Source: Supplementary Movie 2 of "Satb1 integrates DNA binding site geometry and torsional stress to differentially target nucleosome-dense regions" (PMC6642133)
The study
The authors ask how Satb1, a DNA-binding protein that organizes the genome, selects its sites. They combine live-cell imaging with sequencing and compare full-length Satb1 with truncated versions.

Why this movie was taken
It is part of a single-molecule tracking set, one movie per construct. This one shows ∆HD, Satb1 lacking only its C-terminal homeodomain but keeping the N-terminal dimerization domain, CUT1 and CUT2. It is fused to eGFP; the paper's tracking figure uses MCF-10A human breast epithelial cells, which lack native Satb1, though the movie's own description does not name the cells. Imaging is live HiLo-TIRF at 20 Hz, 37 °C. Left: the camera image, apparently in inverted grey, so fluorescent spots look dark. Right: the corresponding trajectories on white. Circles mark the same tracked particles in both; the blue and green colours are not explained. Linking allowed at most 0.25 µm of movement between frames. The printed clock runs 0.0 to 40.0 s; scale bar 2.0 µm. Some consecutive frames of the file may be duplicates.

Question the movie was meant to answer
How do single molecules of this construct move in the nucleus, and how long does each remain trackable?

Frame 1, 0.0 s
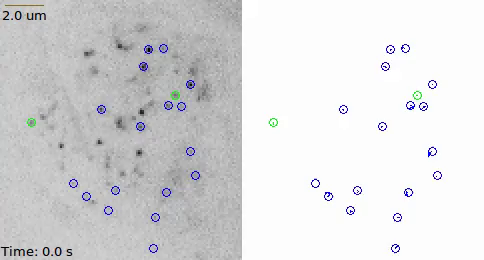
Satb1 molecules lacking the homeodomain are scattered through what is probably one nucleus, many of them apparently slowed enough to be caught as compact spots. Satb1 organizes chromatin by binding AT-rich DNA. Here CUT1 and CUT2 remain to contact DNA and the N-terminal domain can still pair molecules, so the experiment asks how well binding holds without the homeodomain. In general, such nuclear proteins alternate between diffusing, brief sampling of DNA and longer binding. At 20 Hz, a bound eGFP fusion piles its light into one spot, while a freely diffusing one smears into background. Because linking stops at 0.25 µm per frame, the tracks favour bound or slow molecules.

At the start, several tracked molecules are sharp and dark, whereas others are faint or barely rise above background, so some detections are less secure. Blurred patches between them may be moving, out-of-focus or crowded molecules, and darker spots could hold more than one eGFP, including dimers. Several molecules already carry a short path at 0.0 s, so their visits probably began before this clip; most paths stay inside their circles, which fits confinement but cannot yet establish binding or its duration. When a track later ends, unbinding, bleaching, leaving the thin illuminated layer or a failed link could each explain it.

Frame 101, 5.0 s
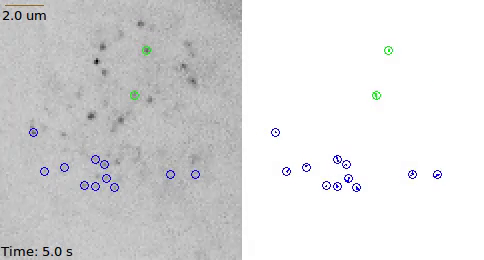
Satb1 ∆HD sorts into mostly brief and a few longer detections. Tracked molecules rise from 19 to 29 by 0.2 s, then fall to 12 at 2.5 s and number 13 at 5.0 s; early bleaching probably contributes, while new spots keep appearing. Most molecules tracked at the start are replaced within about a second.

One upper site is occupied from 1.2 to 5.0 s within roughly 0.2 µm, but by two tracks, the first lasting about 2.6 s and the second starting at 4.0 s, so it may not be one molecule. Single tracks of about 2 to 3 s also hold elsewhere, at the left edge from the start to 2.3 s and in the lower nucleus from 1.1 to 3.4 s and 1.7 to 4.4 s. Such confinement fits binding to slow chromatin, so CUT1 and CUT2, perhaps helped by dimerization, probably still support some multi-second engagement. The short tracks could be transient DNA sampling, but bleaching, focus loss or failed links would shorten them too.

A few places near the left side and in the lower nucleus are detected repeatedly, sometimes as apparently new tracks. Rebinding, eGFP blinking or successive molecules at one site are possible.

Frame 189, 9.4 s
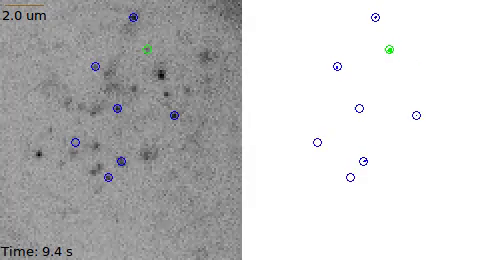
Satb1 ∆HD keeps exchanging quickly at most places, while one site in the upper nucleus is detected in every sampled frame. There one track ends at 6.9 s and another begins at 7.1 s in the same place and builds up through 9.4 s, so this looks like renewed tracking at one site rather than one unbroken visit. Rebinding, eGFP blinking or a second molecule arriving could explain it; either way, this chromatin site probably still engages the protein through CUT1 and CUT2. A second upper molecule, about 1.3 µm away, is also held for about 2 s, from 7.3 to 9.3 s.

Near the lower right, another track lasts from about 6.4 to 8.6 s, stays put until 7.8 s, shifts roughly 0.4 µm by 8.0 s, then hardly moves. It could have released and been recaptured nearby, but the spot is faint and another particle is tracked close by, so mislinking is possible.

Tracked particles swing between 5 and 14 without a steady decline, so arrivals roughly balance losses here. Many of the lower detections at 5.0 s are gone by 5.8 s.

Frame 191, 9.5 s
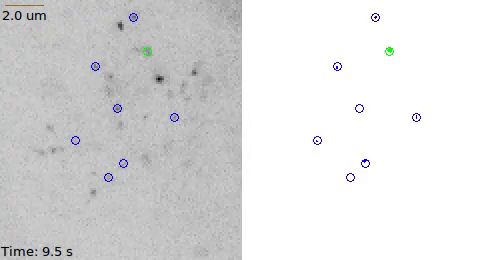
Satb1 ∆HD now shows confined and mobile behaviour side by side. Over this tenth of a second all eight tracked particles persist: four stay put and four shift by only about 0.1 to 0.15 µm, roughly a camera pixel, so localization error or chromatin jitter could account for it. Between them, the untracked spots largely rearrange: sharp ones vanish on the left and in the centre, others appear near the top, upper right and lower left, and diffuse patches change shape. Molecules diffusing in and out of the illuminated layer, pausing only briefly on DNA, probably explain most of this, though blinking or bleaching could remove individual spots.

The darkest untracked spot reappears about 0.2 to 0.25 µm away. A tenth of a second spans two camera intervals, so if it is the same molecule each step could lie within the linking limit; a bright spot need not be a stationary one.

The rightmost tracked molecule looks paler mainly because the whole frame lightens; relative to noise it loses about a quarter, too little to call bleaching, defocus or release.

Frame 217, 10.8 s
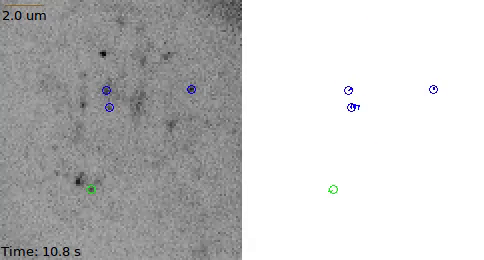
Satb1 ∆HD loses confined molecules faster than it replaces them here: tracked particles go from eight to nine, then to four by 10.6 s, below the earlier range. Sharp untracked spots keep appearing in new places, so molecules are still present but probably mobile; chance, bleaching or defocus could also lower the count.

The persistent upper site changes occupant, or at least track. By 9.7 s a much darker spot with a fresh track sits about 0.1 µm away. It stays dark to 10.3 s, fades at 10.4 s and is gone by 10.6 s. A new molecule or dimer probably arrived briefly, though focus could contribute.

A central molecule is followed throughout: it shifts about 0.3 µm by 10.0 s, then slows, as if captured. Another, at right, stays confined from 10.0 s onward, consistent with binding through the CUT domains. The earlier right-hand molecule flickers in place, fading and recovering, before it is lost by 10.2 s, so blinking or focus is as likely as release.

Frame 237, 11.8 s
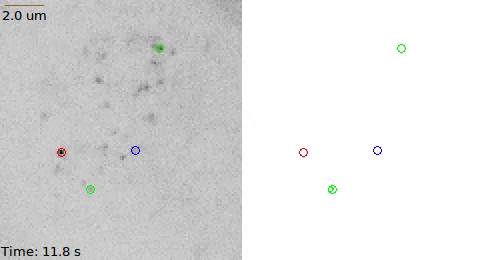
Satb1 ∆HD releases, or loses from view, nearly all its confined molecules here: tracked particles fall from four to one by 11.3 s and return to four only at 11.8 s. Many untracked spots remain and rearrange, so molecules have not run out; most are probably diffusing or sampling DNA too briefly to be kept as tracks. The central molecule that seemed captured is lost by 11.0 s, and the right-hand one by 11.1 s after about a second of confinement, suggesting short engagements unless bleaching or focus ended them.

The upper track ends by 11.3 s as a dark, elongated patch appears about 0.3 µm away. Two camera intervals could cover that distance in linkable steps, so the molecule may have made one larger hop, or newcomers beside it confused the linking.

The lower site stays occupied throughout, within roughly 0.2 µm, despite fluctuating brightness. This fits CUT-mediated chromatin binding, though quick replacement is possible. Of the three fresh detections, one is very dark, possibly multiple eGFPs, and another barely exceeds noise; none has yet shown confinement.

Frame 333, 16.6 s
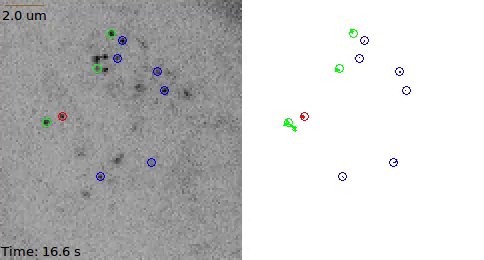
Satb1 ∆HD regains its confined fraction, though unevenly: tracked molecules rise from four at 11.8 s to nine by 12.2 s, dip to five at 12.8 s, then climb to thirteen by 15.1 s and end at ten. The earlier trough was therefore not exhaustion of the pool, and fits chance fluctuation or a temporary focus shift.

Several engagements now last seconds. The very dark left-hand molecule stays within about 0.1 µm for almost 4.7 s, from 11.8 s until it is lost just before 16.6 s. It fades by more than half over its last second or so, so bleaching or defocus may have ended this track rather than release. The upper-right one holds from 11.8 to 15.3 s, and another left-hand one from 13.8 s onward. Such tight confinement supports chromatin binding through CUT1 and CUT2, possibly helped by dimerization, without the homeodomain.

A neighbouring left-hand molecule shifts about 0.5 µm between 14.2 and 14.8 s, then stays put, suggesting release and nearby recapture, though adjacent spots make mislinking possible. The lower site's track ends by 12.8 s. Display contrast drifts, so darkness alone cannot report dimers.

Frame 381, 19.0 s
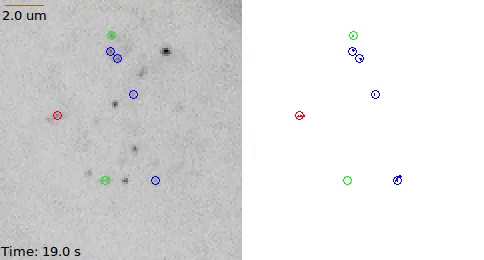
Satb1 ∆HD keeps capturing molecules in the upper nucleus while exchanging quickly elsewhere. Tracked molecules dip from ten to six by 17.1 s, return to ten by 18.0 s and fall to six again by 18.6 s, so arrivals still roughly replace losses.

The left-hand molecule held since 13.8 s stays within roughly 0.1 µm until 18.3 s, about 4.6 s in all. Its spot is absent at 18.4 s and a fresh track starts at the same place at 18.5 s; so brief a gap suggests blinking, though quick rebinding or a new occupant is possible. By 19.0 s that path has moved about 0.25 µm while a second spot sits beside it, so the neighbour may be pulling the localization. The other left-hand molecule, which had relocated earlier, is lost by 17.0 s.

The uppermost site is tracked almost without a break through three successive tracks, and two places below it are repeatedly reoccupied, about 0.5 µm apart. Clustered AT-rich sites could favour such recapture, but blinking or linking gaps remain possible. A faint lower-right molecule moves about 0.35 µm by 18.2 s, then settles, as if captured.

At 19.0 s a very dark, untracked spot appears; the other spots' pallor probably reflects display rescaling rather than bleaching.

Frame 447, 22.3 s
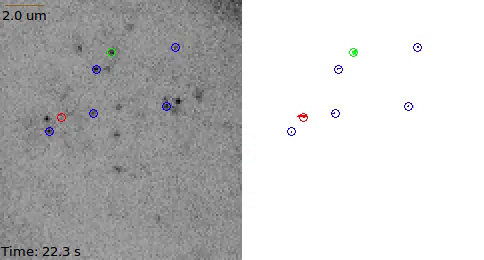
Satb1 ∆HD now shows clear multi-second engagements, alongside continuing rapid exchange. The left-hand molecule, displaced at 19.0 s, is back at its original place within about 0.1 s and then stays within roughly 0.15 µm to 22.3 s, often faint. The neighbouring spot becomes a track of its own as it returns, so the displacement was probably a mixed localization rather than release and capture elsewhere. A lower-nucleus molecule, newly tracked at 19.0 s, holds within about 0.25 µm to 22.0 s and is gone by 22.3 s: nearly a whole visit of about 3 s, though bleaching could have ended it. Both fit CUT-mediated chromatin binding without the homeodomain.

The upper site is occupied again: two tracks there end by 19.6 s although dark spots remain, then one track holds from 19.9 s onward. Linking failure in this crowd therefore shortens some apparent visits.

Three upper-right molecules vanish together at about 21.3 s, one place being redetected by 22.0 s, so local focus loss is as plausible as release. The very dark spot of 19.0 s is gone by 19.6 s and the others regain contrast, supporting display rescaling.

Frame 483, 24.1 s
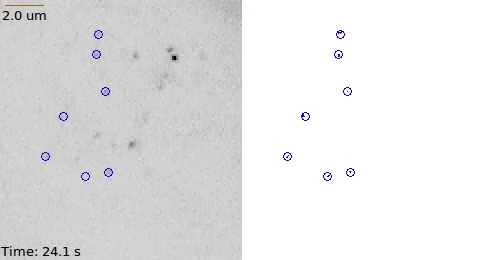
Satb1 ∆HD holds several chromatin sites for seconds, and track endings understate that occupancy. The upper molecule captured at 19.9 s stays put to 23.7 s, then is lost by 23.8 s, leaving a blurrier patch about 0.3 µm away: release after at least 3.8 s, or defocus. The left-hand track running since 18.5 s ends by 23.4 s, after nearly 5 s, yet the same place is detected again from 23.7 s. A faint spot remains there during most of the gap, so a missed link is the likeliest explanation, though rebinding or blinking could contribute.

A lower site likewise loses its track at 23.7 s, shows two dark spots side by side at 23.8 s, and regains a track by 24.1 s. Tracked molecules rise from seven to ten, fall to four, then return to seven. At the minimum many distinct spots remain untracked, so the dip, and probably part of the 11.3 s trough, need not mean release.

Elsewhere exchange stays quick: a right-hand molecule lasts only about 1 s. The pallor at 24.1 s again accompanies one very dark spot, so it probably reflects rescaling.

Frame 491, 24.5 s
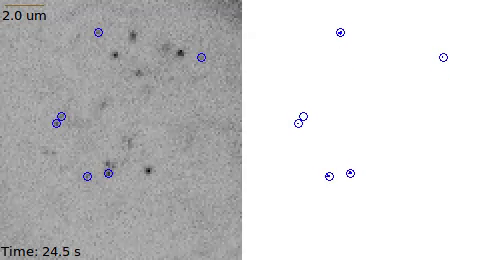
Satb1 ∆HD trades places quickly here while a few chromatin contacts hold: tracked molecules rise from seven to nine by 24.3 s, then fall to six. The lower molecule and the uppermost one stay within roughly 0.1 µm throughout, consistent with CUT-mediated binding, although 0.4 s alone says little about residence. A second upper molecule, a central one and a lower-left one are all lost by 24.5 s; release is plausible, but so are bleaching or missed detection.

At the left, a molecule is lost at 24.4 s and detected again as a fresh track by 24.5 s within about 0.1 µm, while a newcomer settles some 0.45 µm away. So brief a gap suggests blinking or a missed detection more than unbinding, though rebinding is possible.

Untracked molecules mostly look mobile, but a few sharp ones stay put for about 0.1 s without being tracked, so the tracks probably miss some brief pauses on DNA. The very dark spot persists to 24.2 s; contrast recovers once it dims, again supporting rescaling.

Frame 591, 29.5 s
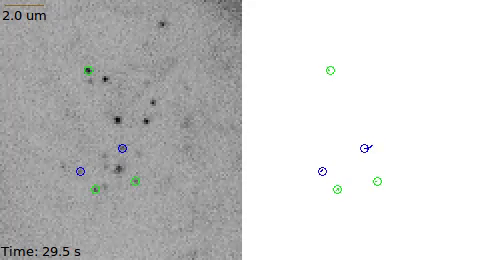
Satb1 ∆HD shows another multi-second engagement, now in the central nucleus. A dark central spot is tracked within 0.1 µm from 25.3 to 27.2 s, several times brighter than a typical tracked molecule, so it may hold more than one eGFP. The place stays occupied, within roughly 0.3 µm, to 29.5 s, when it has turned faint. This fits CUT-mediated chromatin binding without the homeodomain. It may not be one molecule, though: a second spot lies about 0.4 µm away around 27 s, a differently marked track takes over by 27.3 s, and its path includes an excursion of similar length, so exchange or mislinking is possible.

An upper site is likewise occupied from 26.6 to 29.5 s within about 0.1 µm, by one track and then another. At the left, the redetected molecule of 24.5 s lasts near its place to 26.2 s, whereas the newcomer beside it is gone by 25.4 s.

Elsewhere turnover is quick: most molecules tracked at 24.5 s are lost by 25.4 s. Tracked molecules fall from six to two at 26.4 s and stay near three through 28.5 s before recovering to five, while several sharp spots appear untracked at 29.5 s, so molecules remain plentiful.

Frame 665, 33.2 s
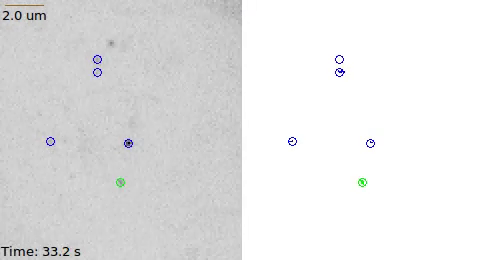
Satb1 ∆HD keeps a few multi-second contacts in the lower nucleus while most other molecules turn over within about a second. One lower molecule stays within roughly 0.2 µm from 29.4 to 32.8 s and is gone by 33.2 s. A second settles about 0.85 µm away by 30.9 s and remains, and a third, nearer the left, is held until 30.8 s. The upper site's current track, running since 27.4 s, holds to 30.7 s with steady brightness and its spot is gone by 30.8 s, a visit of about 3.4 s. These fit CUT-mediated chromatin binding, though bleaching could set where they end. The five sharp untracked spots of 29.5 s are gone by 30.1 s, as expected of mobile or briefly sampling molecules.

A right-of-centre molecule loses its track by 32.0 s while a darker spot sits in nearly the same place, so missed linking again understates occupancy. Near the centre, a molecule held since 32.3 s brightens about fivefold at 33.1 s without moving: a second arrival, recovery from blinking or better focus. An upper molecule shifts about 0.3 µm. Tracked molecules number three to eight, fewer than earlier, possibly reflecting bleaching.

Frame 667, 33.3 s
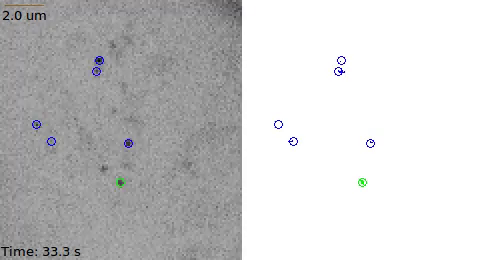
Satb1 ∆HD keeps its two confined contacts while mobile molecules shift around them. The central and lower molecules move less than about 0.05 µm in this tenth of a second. The lower one has now held for about 2.4 s, consistent with CUT-mediated chromatin binding. The central molecule falls to about a third of its 33.2 s brightness without moving, yet remains brighter than before its surge. Such a large change at a fixed place fits blinking of one or more eGFPs, or a brief focus change; a second molecule sharing the site is not excluded.

The upper detection, barely visible at 33.2 s, becomes one of the darkest spots about 0.1 µm away, but much of that change is contrast rescaling: allowing for it, the spot gains less than twofold, so a newcomer is not required. A fresh track starts at the left, raising the count from five to six. The sharp untracked molecule near the top turns fainter and blurrier, shifted about 0.15 µm if it is the same one, as expected of movement or defocus. Other untracked spots and diffuse patches probably emerge partly through the same rescaling, so they need not all be new arrivals.

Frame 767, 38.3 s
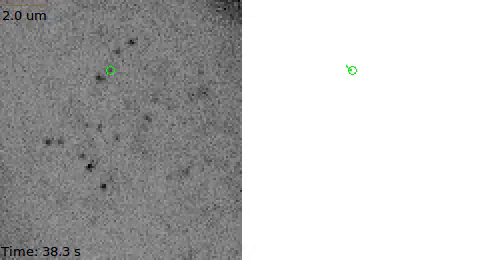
Satb1 ∆HD keeps only a little confined binding in view while mobile or briefly sampling molecules remain. Tracked particles rise to eight at 33.5 s, fall to one at 35.5 s, recover to four by 36.7 s and are down to one at 38.3 s, yet about ten sharp spots sit untracked then. The low count is therefore not simply exhaustion; most of these molecules probably pause too briefly to be kept as tracks. Detectable spots are nevertheless only about a third as many as in the first seconds, so bleaching probably contributes.

The lower molecule holds to 34.2 s, about 3.3 s in all. A differently marked, fresh track occupies its place from 34.4 s, and the place is detected again to 37.4 s, so rebinding, a newcomer or blinking is possible. Another molecule, about 1.5 µm away, stays within roughly 0.25 µm from 33.9 to 36.7 s. Both fit CUT-mediated chromatin binding, with bleaching still a possible end.

The central molecule brightens again in place by 33.5 s and vanishes within a tenth of a second, as abrupt bleaching, blinking or release would give. The remaining upper track is new at 38.0 s; it moves about 0.4 µm by 38.3 s among crowded neighbours, so movement or mislinking is possible.

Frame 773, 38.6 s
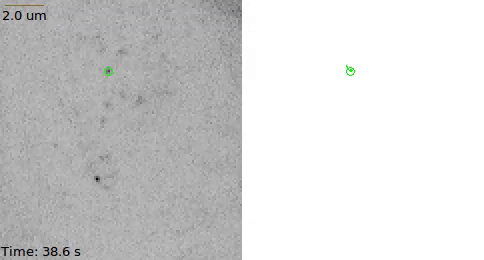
Satb1 ∆HD keeps one confined tracked molecule in the upper nucleus while most of the others rearrange within a tenth of a second. The upper molecule, which may have hopped before 38.3 s, now stays within about 0.15 µm and sharpens by 38.6 s. That fits capture on chromatin through the CUT domains, but 0.3 s is too short to establish binding, and better focus could sharpen it.

At least three untracked molecules also pause. In the lower nucleus one holds its place from 38.3 to 38.5 s and is gone by 38.6 s. Another appears about 0.5 µm away by 38.4 s and remains to the end. A faint one near the top stays put to 38.5 s, then blurs and shifts about 0.2 µm. Brief DNA sampling probably explains these, so a count of one tracked particle understates current contacts.

Most other sharp spots of 38.3 s are gone by 38.4 s, as expected of mobile molecules, although display rescaling around the very dark lower spot exaggerates the loss.

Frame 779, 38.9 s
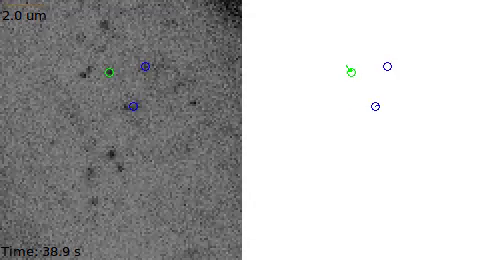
Satb1 ∆HD still has one confined molecule in the upper nucleus, while nearly every other contact turns over. The upper track stays within roughly 0.1 µm, extending its hold to about 0.6 s. Its spot loses about half its contrast by 38.8 s, and its darkness at 38.9 s mainly follows the darkening of the whole frame. This fits one molecule drifting in focus or flickering at the same chromatin site, so continuous binding is plausible but not secure.

The dark lower molecule keeps its place to 38.7 s and is gone by 38.8 s, after at least 0.3 s: a short visit that the tracking missed, ended by release or bleaching. Neighbouring spots then appear in changing positions, as expected of mobile molecules. One near the top, if the same molecule, moves about 0.4 µm between 38.8 and 38.9 s, close to the most that two linked steps could cover.

Tracked particles rise from one to three, but both new tracks are faint by 38.9 s, and a darker patch lies beside one of them, so neither establishes new binding.

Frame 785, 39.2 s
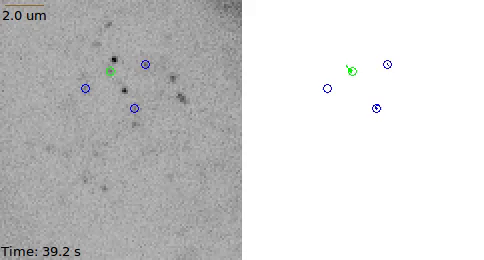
Satb1 ∆HD makes several brief contacts at once here, most of them untracked. The upper-right molecule, too faint at 38.9 s to count, darkens by 39.0 s and stays within about 0.1 µm to 39.2 s; its pallor at the end is mostly rescaling. It now looks like a real confined molecule, probably sampling DNA through its CUT domains, though 0.3 s cannot show stable binding.

The longer upper track stays in place but is faint from 39.0 s onward. As it fades, a dark spot appears about 0.7 µm away and stays within roughly 0.2 µm to 39.2 s without being tracked: a hop beyond the linking limit or a newcomer.

Two lower molecules and one below the central track also pause for about 0.2 s untracked. Right-hand spots move about 0.3 to 0.6 µm in a tenth of a second, if identities hold, as expected of mobile molecules. The new left track is still faint at 39.2 s, and the general pallor probably reflects rescaling.

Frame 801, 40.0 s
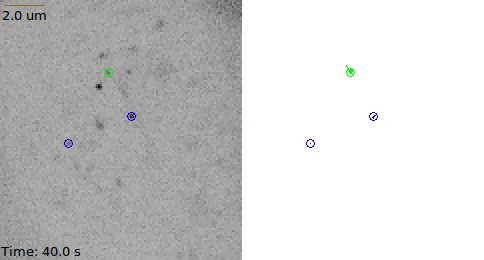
Satb1 ∆HD ends the movie as it has mostly behaved throughout: a few confined contacts amid rapid exchange, with tracked particles going from four to three. The left-hand detection, faint when it first appeared, darkens by 39.3 s and stays within about 0.15 µm to 39.6 s, so it was probably a real molecule, lost by 39.7 s. The upper-right molecule darkens again in place at 39.4 s and is gone by 39.6 s, about 0.7 s in all. Both fit brief DNA sampling through CUT1 and CUT2, though bleaching or defocus could end them.

By 39.6 s a dark molecule is newly tracked about 0.65 µm from the lost central one; it moves about 0.2 µm by 39.8 s, then barely shifts, as if captured, and another is picked up at the lower left by 39.8 s. The upper track keeps its place for at least 1.7 s, faint but detectable throughout, so one dim or slightly defocused molecule could account for it. The recording stops with three tracks open, so their full durations are unknown.

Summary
Satb1 without its homeodomain keeps CUT1 and CUT2 for contacting DNA and the N-terminal domain for pairing. In this nucleus it alternates between brief pauses and a few longer holds. Tracked molecules rise from 19 to 29 by 0.2 s and fall to 12 at 2.5 s. Counts then fluctuate around a slow decline, averaging about 13 in the first 10 s and 4 in the last: one at 11.3 s, 13 at 15.8 s, one at 38.3 s, three at 40.0 s. Detectable spots also fall to about a third, so bleaching probably contributes, although many spots remain at each trough.

Most molecules turn over within about a second, as expected of diffusion with brief DNA sampling. Some stay within about 0.1 to 0.25 µm for seconds: 11.8 to 16.5 s, 13.8 to 18.3 s, 18.5 to 23.3 s, 19.9 to 23.7 s and 29.4 to 32.8 s. These fit chromatin binding through the CUT domains, but binding itself is inferred.

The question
∆HD molecules show confined and mobile behaviour side by side, with occasional apparent shifts of 0.4 to 0.5 µm followed by arrest (7.8 to 8.0 s, 14.2 to 14.8 s). Among 239 tracks seen from start to end, the median is 0.8 s, about 14% reach 2 s, and the longest three last 4.6 to 4.9 s. No complete track is shorter than about 0.5 s, so briefer contacts appear to be left out. The circle marking sorts tracks by eventual duration, with breaks near 2 and 4 s.

These are trackable times, not residence times: bleaching, blinking, defocus and missed links also end tracks. The companion movies help. The N-terminal domain alone shows many spots but averages under one tracked molecule, and only one track passes 2 s. Full-length Satb1 resembles ∆HD in number tracked (about eight) and median, with more tracks over 4 s (eight against three). So confinement appears to need CUT-mediated DNA contact and to survive loss of the homeodomain, but one movie per construct cannot settle differences in duration.

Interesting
1. Some places are occupied again soon after a track ends: about 10% regain one within 1 s and 0.2 µm, against roughly 2% at later delays. One left-hand site is held by four tracks from 13.8 to 26.2 s. Clustered AT-rich sites could recapture Satb1. Confidence is low to moderate, because blinking and missed links look similar, and one gap still shows a faint spot. Dual-colour HaloTag labelling would reveal different molecules visiting one site; fixed or H2B-bound fluorophores would calibrate blinking.

2. Some molecules seem to shift and then settle nearby (7.8 to 8.0 s, 14.2 to 14.8 s, 38.0 to 38.3 s), suggesting local search after release. Confidence is low, because neighbours invite mislinking. Sparser labelling, faster imaging and comparison with simulated diffusion would test it.

3. Two very bright molecules (11.8 s, 25.3 s) hold for 4.7 and 2 s, which might suggest that dimers bind longer. Across all complete tracks, however, brightness does not predict duration. Stepwise bleaching counts on raw intensities and a dimerization-deficient ∆HD would test this properly.

